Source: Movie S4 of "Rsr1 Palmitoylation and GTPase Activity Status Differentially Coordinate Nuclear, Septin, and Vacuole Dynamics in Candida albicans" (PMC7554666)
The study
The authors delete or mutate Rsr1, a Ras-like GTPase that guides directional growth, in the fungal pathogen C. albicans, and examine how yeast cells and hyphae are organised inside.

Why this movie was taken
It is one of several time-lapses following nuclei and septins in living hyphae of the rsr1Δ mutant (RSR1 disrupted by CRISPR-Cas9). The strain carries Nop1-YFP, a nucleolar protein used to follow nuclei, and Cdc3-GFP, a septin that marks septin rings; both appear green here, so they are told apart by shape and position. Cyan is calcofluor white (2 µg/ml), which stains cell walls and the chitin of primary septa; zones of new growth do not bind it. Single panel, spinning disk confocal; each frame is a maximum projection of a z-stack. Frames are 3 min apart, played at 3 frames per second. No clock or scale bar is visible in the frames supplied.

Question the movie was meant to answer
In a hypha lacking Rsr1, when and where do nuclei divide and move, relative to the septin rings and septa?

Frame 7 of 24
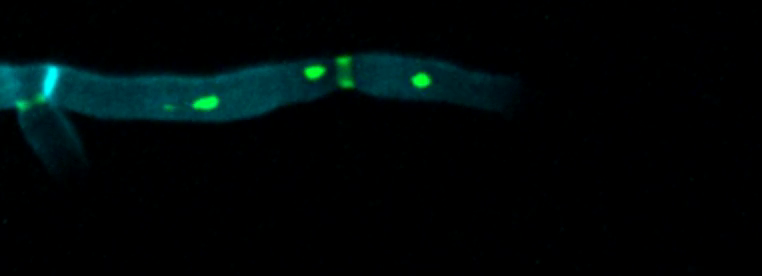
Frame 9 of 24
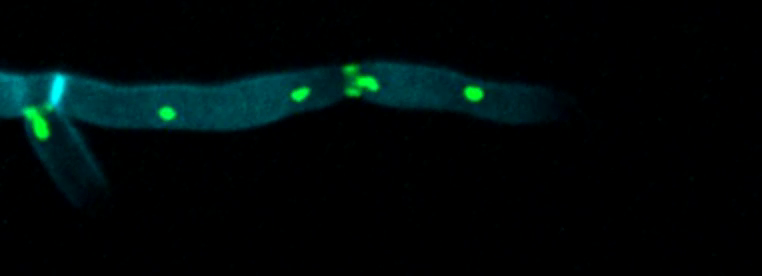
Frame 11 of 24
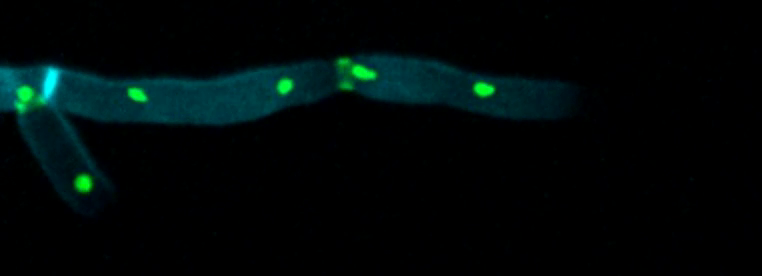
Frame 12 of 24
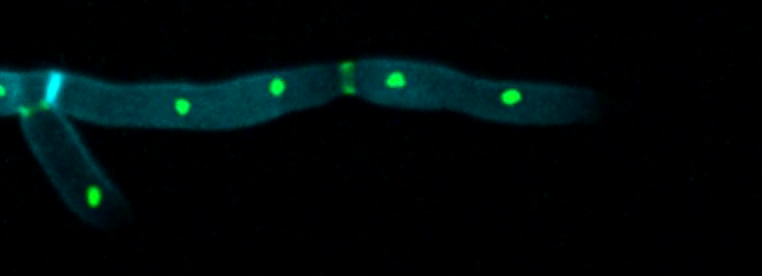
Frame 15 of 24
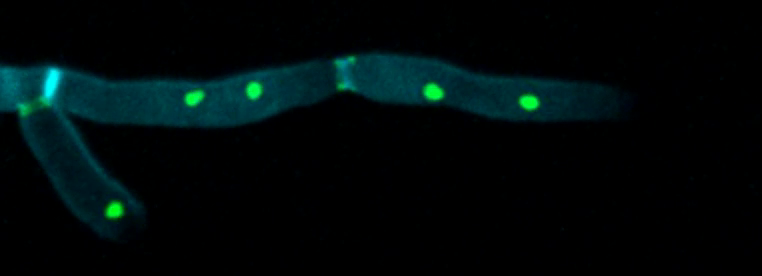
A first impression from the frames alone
Each compartment appears to inherit two sister nuclei, not one daughter from each division. Following the order of Nop1 bodies, the first mitosis gives the apical body plus the one just behind the ring (frame 7). The second gives the two rear bodies (frame 8). The body at the ring then lies on the tip side (frame 9), and nothing crosses again before chitin appears (frame 15). So the front pair would be sisters, and so would the rear pair. In ordinary hyphal division the sisters go to different compartments. Co-inheritance would keep the count at two per side while sorting nuclear lineages, so a genetic difference between the two starting nuclei could be fixed in separate compartments. The tracking assumes that nuclei kept their order in the 3-min gaps, which is not certain because one body moved more than two tube widths in a single step.

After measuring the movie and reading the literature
Sister nuclei stay together across the fungal septum
In this one hypha lacking Rsr1, both daughters of one nucleus end up in the tip compartment and both daughters of the other stay behind, as the authors' own Movie S4 legend and Figure 4C already report.

What cannot be tested comes first: there is no lineage or chromosome label, no faster imaging and no wild-type movie in this set, so the genetic consequence and the cause stay untested. What can be tested is whether the four nuclei sort as sister pairs in this one hypha.

In wild-type hyphae one sister stays in the mother compartment and the other crosses the septin ring. Here 2 of 2 main-axis divisions keep both sisters together. Nop1 signal serves as a rough mark because the starting nuclei differ in brightness (500 and 647 at frame 4). At frame 6 one round body (475) remains in the mother and an elongated two-part mass lies past the ring. At frame 7 that mass has become 404 behind the ring and 381 in front, while the other nucleus is still single (437); it then gives 266 and 270 at frame 8. The body behind the ring was therefore thrown back from the tip compartment, and it re-enters at frame 9. Two bodies lie on each side in every frame from 9 to 16, and chitin rises at the ring from frames 14-15.

A swap of nuclei across the ring fits worse at all four frames tested and all three assumed errors. The margin is large at frames 10 and 15 but falls to 1.4 log units at frame 13 with the largest error, because the inner front body is then nearly as dim as the rear pair. Clipping, projection and ring overlap also limit precision. This is strong support, not a lineage proof.

Other rsr1Δ divisions show one outcome among several. S2 keeps sisters together in 2 of 3 divisions and S3 in 2 of 2; S5 separates them, as does this movie's side branch at frames 9-11, giving 6 of 9 in all. That does not support a rule.

The paper already reports this case. The Movie S4 legend states that both daughters of the first division enter the daughter cell, one after a temporary return, and that both daughters of the second are retained. Figure 4C draws those lineages, and the text names each pattern as a route to multinucleate cells. Figures 3, 5, 7, 10 and S1 give context but no sister tracking. What is left is a remark about genetic sorting without evidence, and a minor disagreement: Figure 4C has the rear nucleus overtake and divide first, whereas brightness favours the front nucleus. The finding is real, but it is the authors' own result.

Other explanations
1. Nuclei swapped across the ring between frames 8 and 9, one sister of each pair per side (about 3%). Disfavoured at frames 10, 12, 13 and 15 for all three assumed errors (1.4 to 21.5 log units). For it: nucleolar signal is not a lineage label and 3-min sampling cannot exclude it outright.
2. The first mitosis straddled the ring, with the rear body of frame 6 as one daughter (about 1%). That body is 475, like an undivided nucleus (470-505 in frames 3-4), and it then divides itself.
3. A later swap across the ring, frames 10-15 (about 1%). Counts stay two per side and the frame-15 brightness test favours no swap by 3.7-19.7 log units. For it: inner front (352, 350) and rear bodies (308, 322) are close at frames 12-13.
4. Noise, drift or repeated frames: rejected.

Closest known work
PMC7554666 (source, opened): the same hypha, same pairing and same conclusion. Left as new: only the untested remark on genetic sorting.
PMC4767323 (opened): wild-type C. albicans hyphae, 1 frame/min. One sister stays in the mother and the other crosses the presumptum; of 42 divisions none occurred across the septal plane. This is the normal baseline; it differs by separating sisters.
PMC5797091 (opened): int1ΔΔ sep7ΔΔ yeast cells become multinucleate through segregation and cytokinesis defects. Similar class of defect; different mutant and cell form, with no sister tracking across a hyphal ring in the passages read.

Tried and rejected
Thresholds 40-150 were compared because single thresholds merged the ring with bodies at frames 6, 8, 9 and 11. A swap was first tested at frame 10, then at four frames with three error levels and all four possible exchanges; it stayed disfavoured. First mitosis straddling the ring was rejected by signal conservation. A general rule of co-inheritance was rejected by 3 of 9 divisions. Not possible here: faster imaging, photoconversion or a chromosome tag, and a wild-type control movie.

